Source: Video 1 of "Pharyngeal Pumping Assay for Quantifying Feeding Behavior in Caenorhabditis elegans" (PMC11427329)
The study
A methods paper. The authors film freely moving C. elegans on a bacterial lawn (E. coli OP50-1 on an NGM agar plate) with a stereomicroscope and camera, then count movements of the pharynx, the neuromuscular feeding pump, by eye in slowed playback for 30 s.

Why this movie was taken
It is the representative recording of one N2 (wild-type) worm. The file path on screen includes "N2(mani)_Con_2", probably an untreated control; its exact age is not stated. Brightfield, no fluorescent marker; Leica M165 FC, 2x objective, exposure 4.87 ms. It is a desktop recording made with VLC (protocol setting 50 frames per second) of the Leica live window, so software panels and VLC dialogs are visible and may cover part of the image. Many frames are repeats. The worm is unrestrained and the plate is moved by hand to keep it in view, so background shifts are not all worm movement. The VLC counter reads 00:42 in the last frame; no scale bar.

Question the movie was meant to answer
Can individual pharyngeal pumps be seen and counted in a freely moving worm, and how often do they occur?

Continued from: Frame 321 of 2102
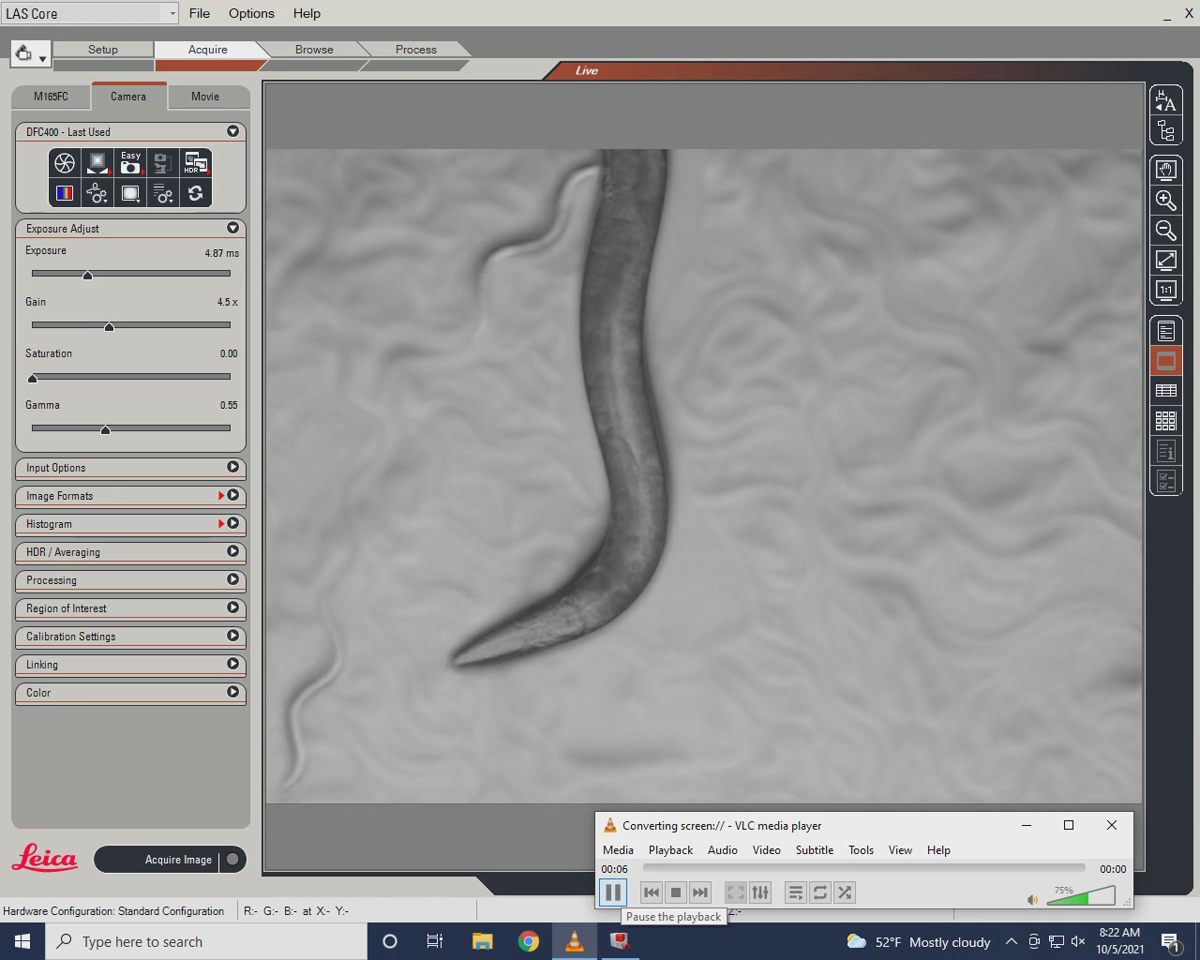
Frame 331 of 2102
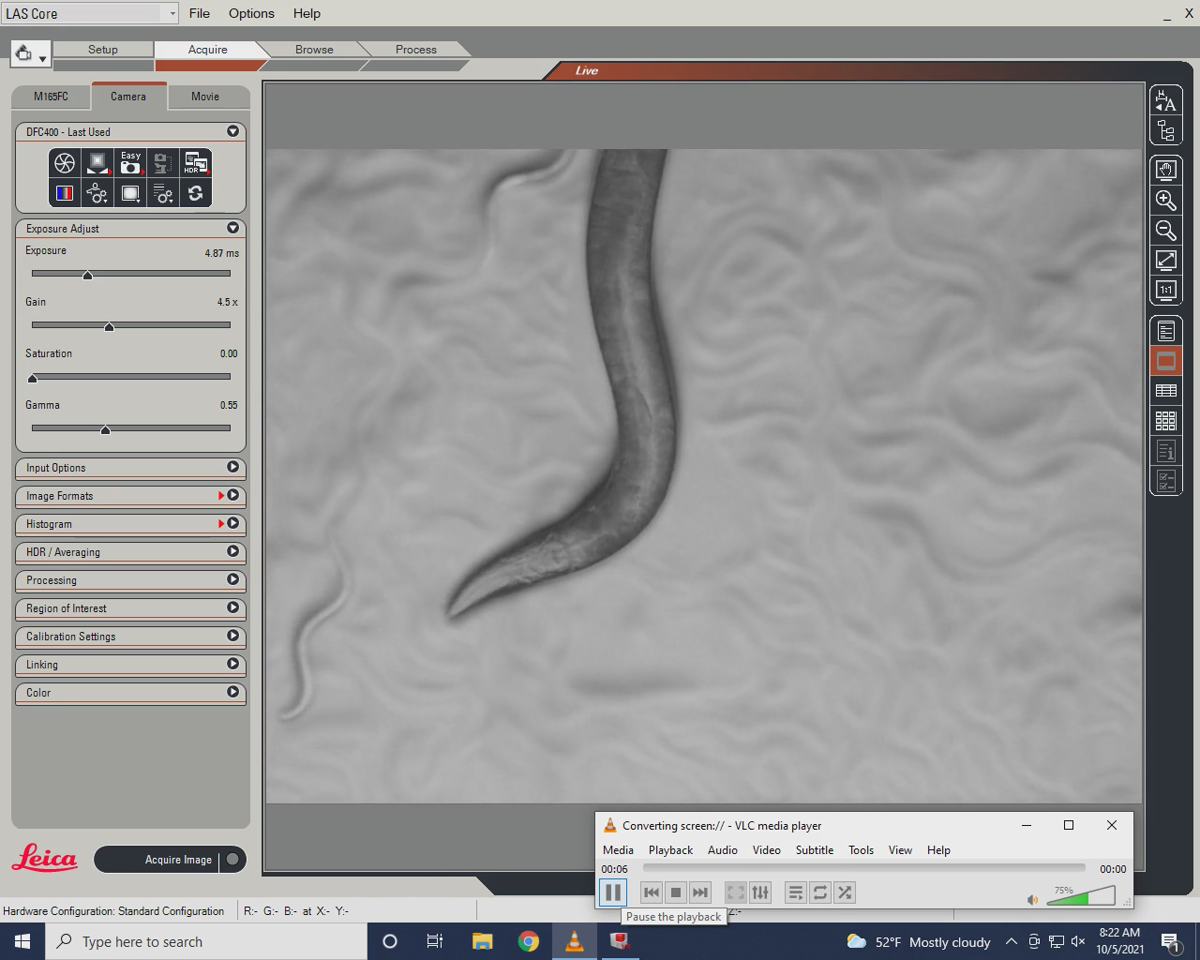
The worm keeps crawling forward while its head muscles start the opposite bend. Over about 0.2 s the tip and pharyngeal region each advance roughly 0.4 of a body width against the lawn; the larger shift of the whole scene comes from the plate being moved. The head, nearly straight at first, turns its tip toward the opposite side, while the existing bend stays almost fixed on the agar and the body slides through it. Muscle balance has probably switched in the head before the wave reaches the midbody, so propulsion and head steering are coordinated again after the pause.

The pharynx stays visible as a paler, textured region ahead of the intestine, but its bulb and grinder are less distinct, probably because the head is bending or rolling. No stroke can be separated from this motion, and the interval is slightly shorter than one expected pump cycle.

The thin form I called a probable larva now moves only with the lawn, which neither confirms nor excludes that identity over so short a time.

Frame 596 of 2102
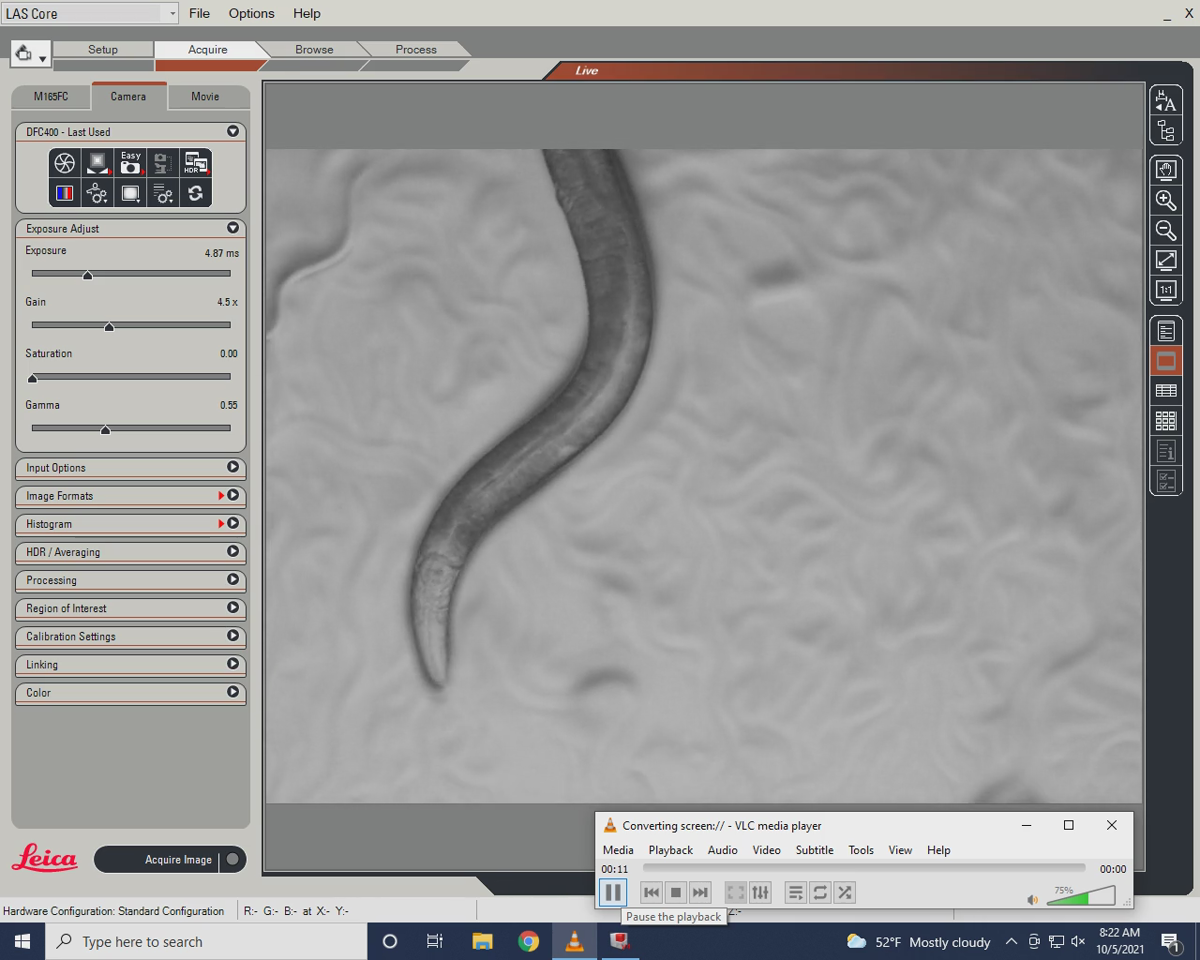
The worm completes about one full crawling cycle, so its head oscillator and body-wall muscle have settled into steady forward propulsion. The head swings to one side over roughly 2 s, curls sharply back, then straightens. Nearly the same posture returns after about 4.4 s, which replaces my earlier estimate of 3 s. The bend formed at the pharynx moves backward along the intestine as the opposite bend forms ahead of it.

Against lawn marks the terminal bulb advances about eight to nine body widths in 5.3 s, more slowly around the sharp curl and faster afterward. Proprioceptive coupling probably passes each bend on to the next body region, though the curl may also be a steering or foraging movement.

Pumping carries on during this propulsion. The grinder, the dark centre of a terminal bulb now distinct just ahead of the intestine, shows a rhythm near 4.7 strokes per second, clearest in the first 1.6 s and fainter afterward as the head turns. Some 20 strokes thus fit into one body wave, so the pharynx is not paced by crawling.

The thin form appears to have progressed slightly along its length relative to the lawn, again favouring a larva.

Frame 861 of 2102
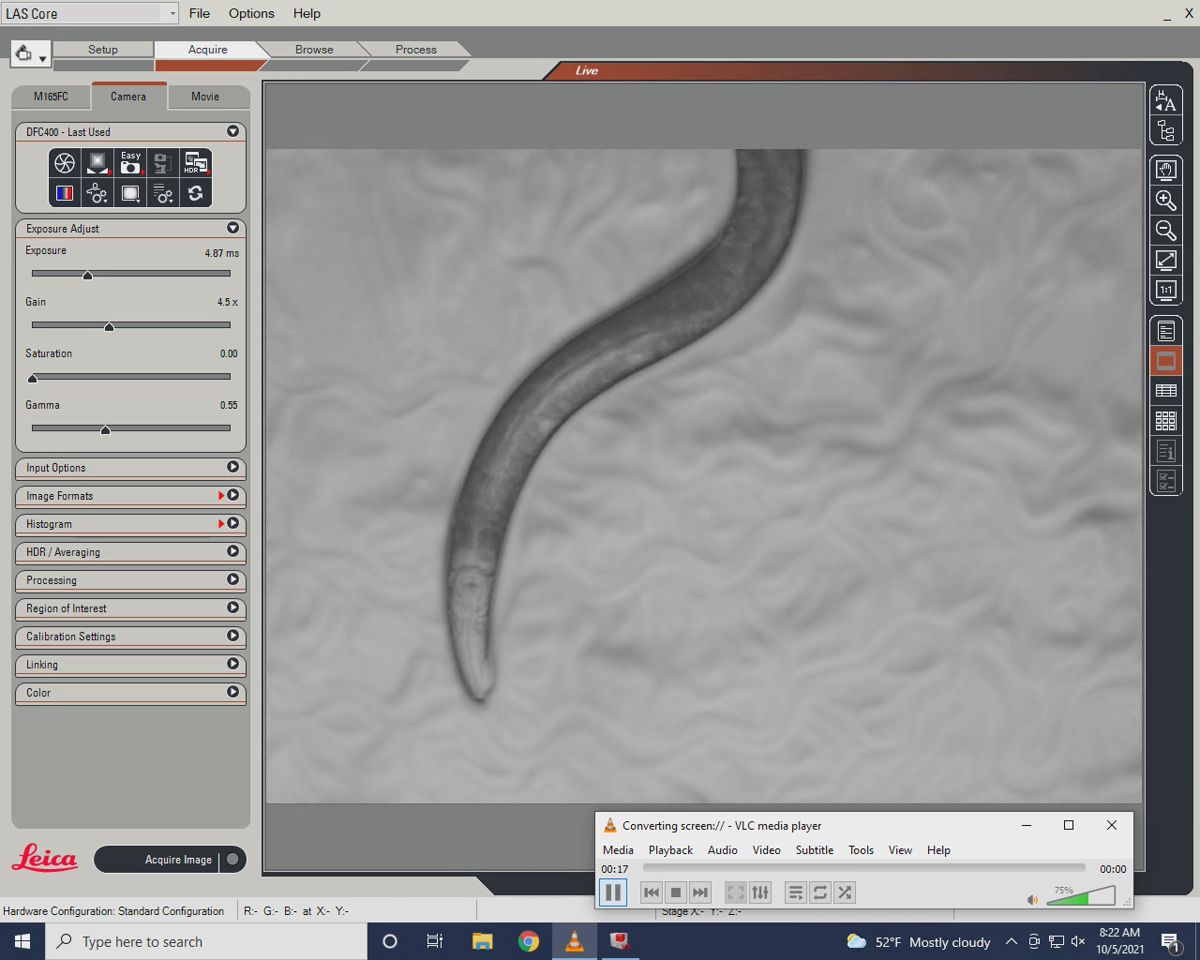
The worm is repeating the same crawling cycle, so its locomotor circuit has held a steady rhythm. Two separate postures of the cycle, a head curved to one side and then a nearly straight head, each return after about 4.4 s, matching the earlier estimate. Over one such cycle the terminal bulb advances about eight body widths against a lawn mark. The head again curls sharply to the same side midway, and that bend then passes back along the intestine. This repetition favours a regular part of the stroke over an isolated steering movement.

The grinder strokes about 4.7 times per second, readable as the head enters the curl and again for about a second once it has straightened. Between these spells the bulb and its dark centre are harder to read, probably because the pharynx bends and perhaps tilts, so a faint rhythm does not mean that pumping stopped. From other work, the pharynx has its own nearly autonomous set of 20 neurons (PMC4791602, PMC8989417). A rate that stays near 4 to 5 per second while bends recur about every 4 s fits two separate rhythm generators.

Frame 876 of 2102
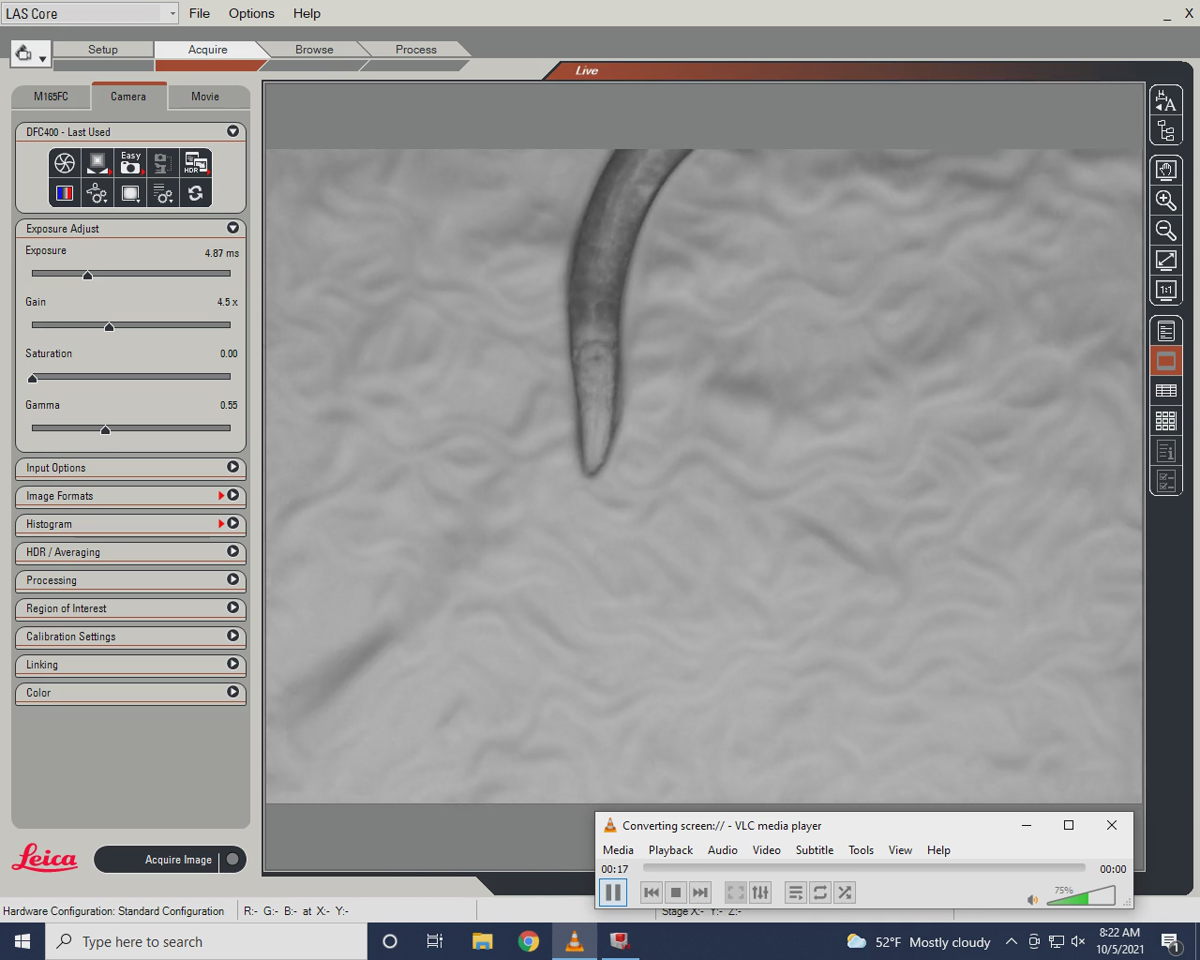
The worm's head muscles are reversing the current bend while the body keeps its curve, the same head-first step seen in earlier cycles. The tip stays angled to one side for the first half of this 0.3 s interval, then swings through the midline and ends nearly straight. The curve over the anterior intestine hardly changes, so the new balance between muscles on the two sides has not yet spread backward.

The large displacement of the scene is mostly the plate being moved. Against lawn marks, the terminal bulb advances only about half a body width, close to the earlier cruising pace, so this handling causes no visible pause or reversal.

The bulb's dark centre, probably the grinder, stays visible just ahead of the intestinal boundary despite the head swing. About one pump could fit at 4 per second, but no backward-and-return movement of the grinder can be distinguished, so a pump is neither shown nor excluded.

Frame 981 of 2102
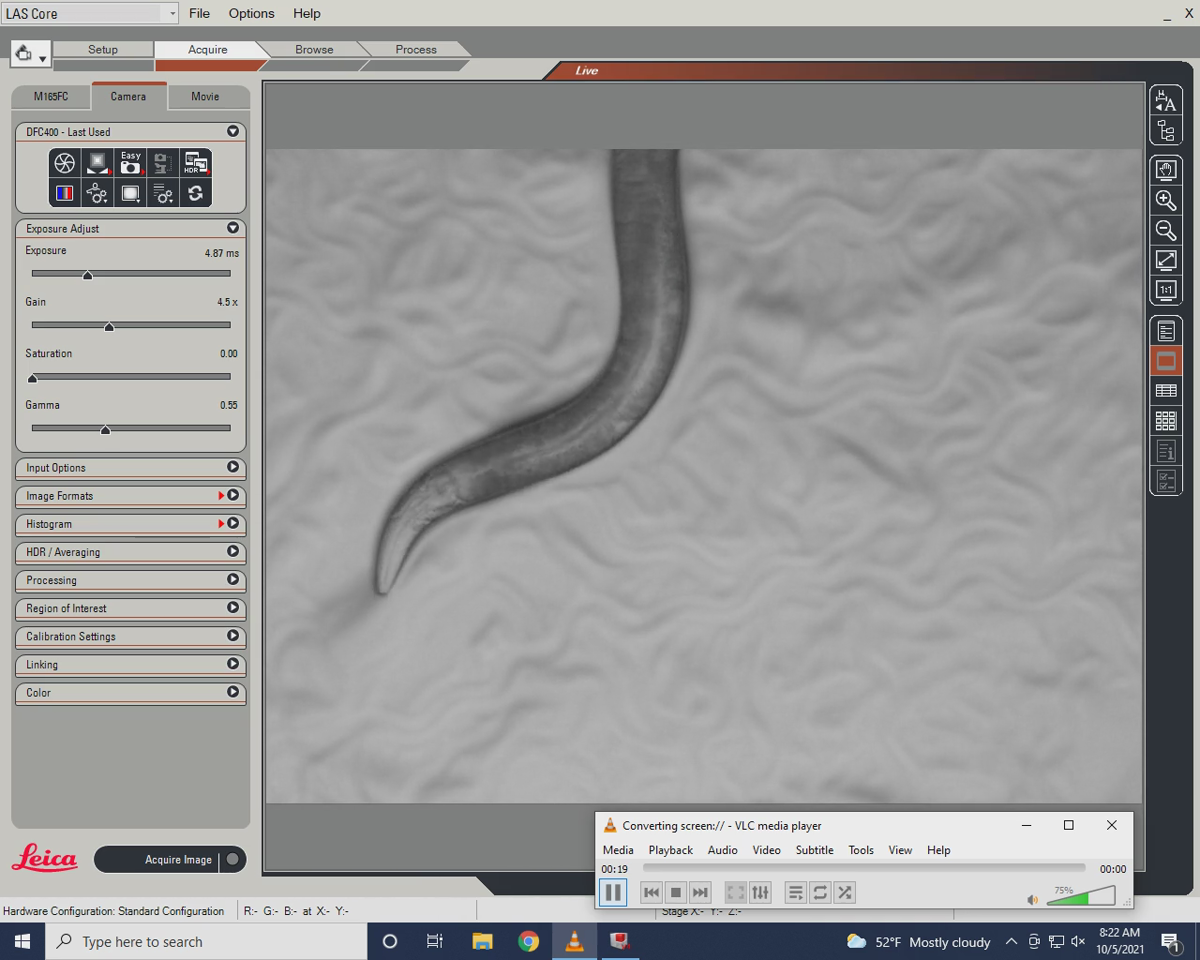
The worm drives a new bend from its head into its body in about 2.1 s while crawling forward. The head finishes its swing within 0.35 s, reverses, and curls sharply to the other side by about 1.1 s. It then straightens and bends back, leaving an S-shape. The curl stays almost fixed on the agar while the anterior intestine slides into it, so body-wall muscle behind the pharynx is probably taking up the contraction the head began.

After the early plate shift is allowed for, the terminal bulb travels between five and six body widths along its curved path. That is faster than the earlier cycle average, and it does not slow at the curl, so slowing there is not a fixed part of the stroke.

A pale line along the intestine is probably its lumen, which receives the crushed food. The probable grinder is distinct until the curl, then blurs as the pharynx bends or tilts. Its rhythm, near 4.5 strokes per second, shows only weakly above the general movement of the head, but it agrees with the earlier rate and suggests that pumping continues through this fast crawl.

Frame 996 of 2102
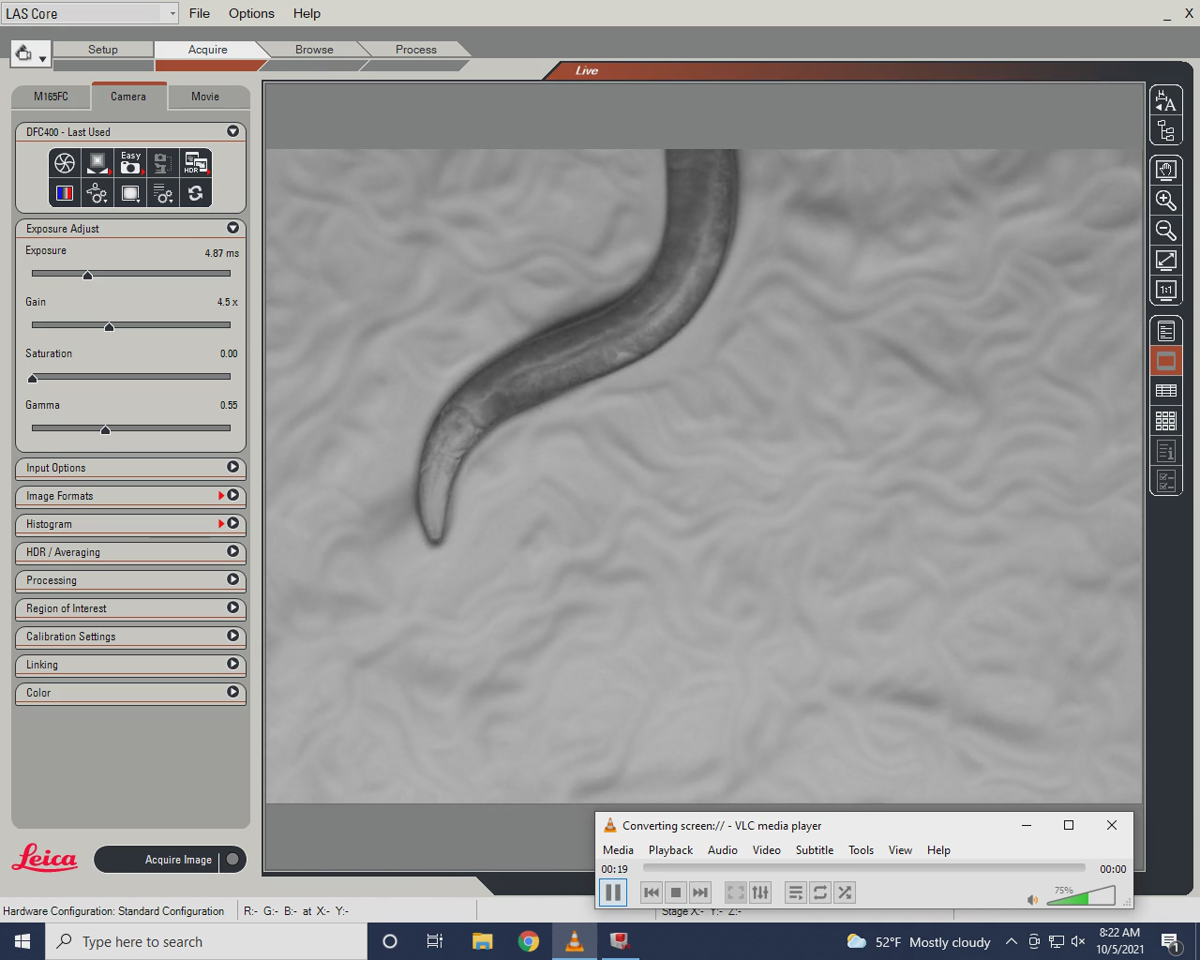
The worm is deepening the bend at its pharynx while crawling forward, so head muscles on the inner side are probably still contracting as the opposite side relaxes. Over about 0.3 s the tip turns from angled outward to angled slightly inward. The curve farther back along the intestine stays almost fixed on the agar as the body slides through it. Against lawn marks, the terminal bulb advances about half a body width, close to the earlier cruising pace; most of the scene's larger displacement is the plate being moved.

The terminal bulb, a rounded structure with a dark centre that is probably the grinder, becomes clearer just ahead of the intestine even as this bend deepens. That weakens my suggestion that bending itself blurs it; roll or focus probably matters more. About one pump could fit at 4 per second, but the grinder's small apparent changes cannot be separated from the turning head, so no stroke can be counted.

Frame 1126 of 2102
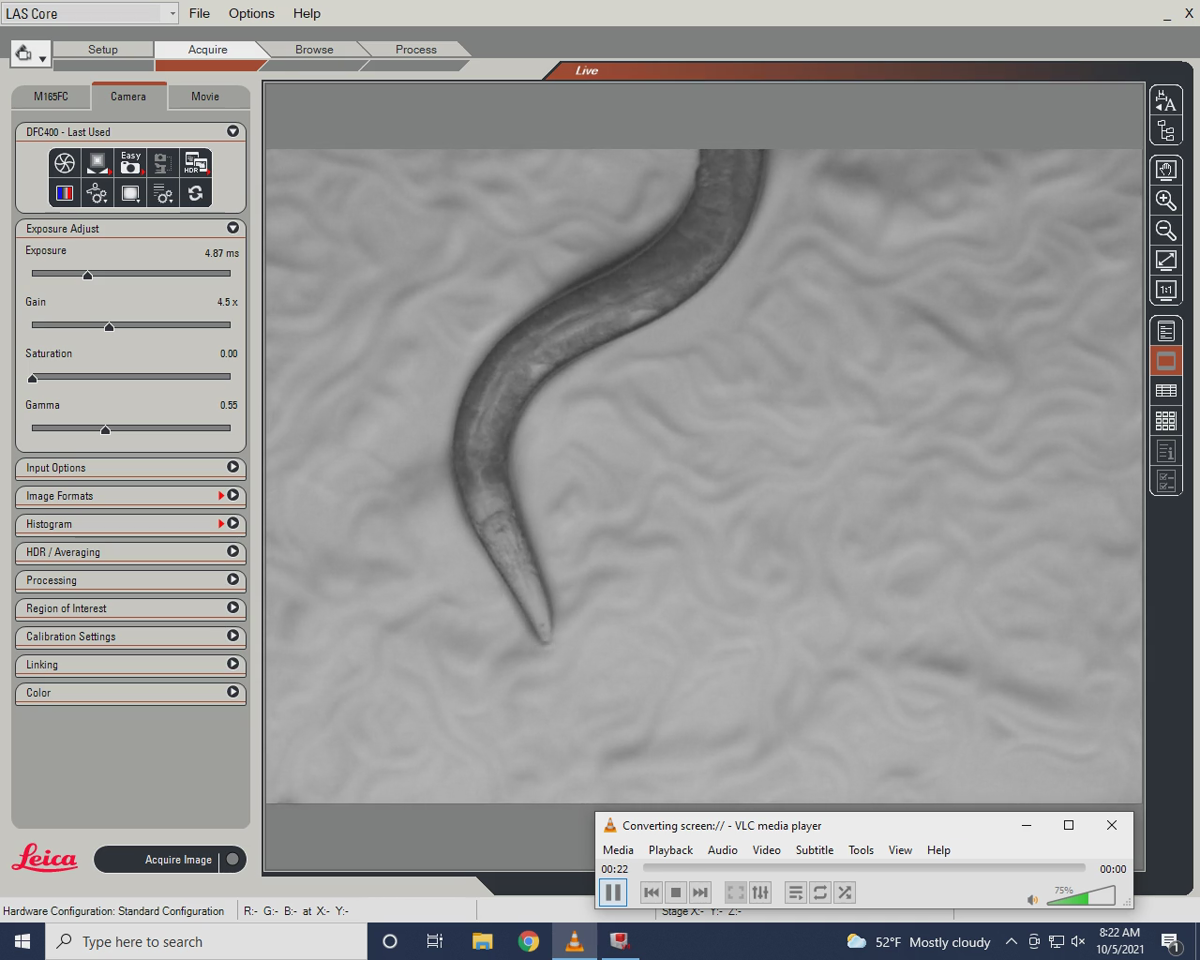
The worm slows markedly while its head makes an extra side-to-side sweep, yet its pharynx keeps pumping. Against lawn marks, the terminal bulb advances only about two body widths in 2.6 s, less than half the earlier cruising pace, and it hardly moves in the middle 0.9 s. Around that stall the tip swings outward, curls sharply to the opposite side within about 0.5 s, then straightens as crawling resumes. The old pharyngeal bend now lies over the anterior intestine. Head muscle probably reverses faster than the body wave can follow, perhaps as local foraging.

The dark centre of the bulb, probably the grinder, stays visible through the sharp curl, further weakening bending as the cause of blur. It strokes about 4.4 times per second for most of the slow period, one of the clearest stretches so far. Feeding therefore does not slow with locomotion, and a stalled worm is easier to count.

A small notch and textured patch about nine body widths behind the mouth are probably the vulva, fitting an adult hermaphrodite. The head would then have curled dorsally.

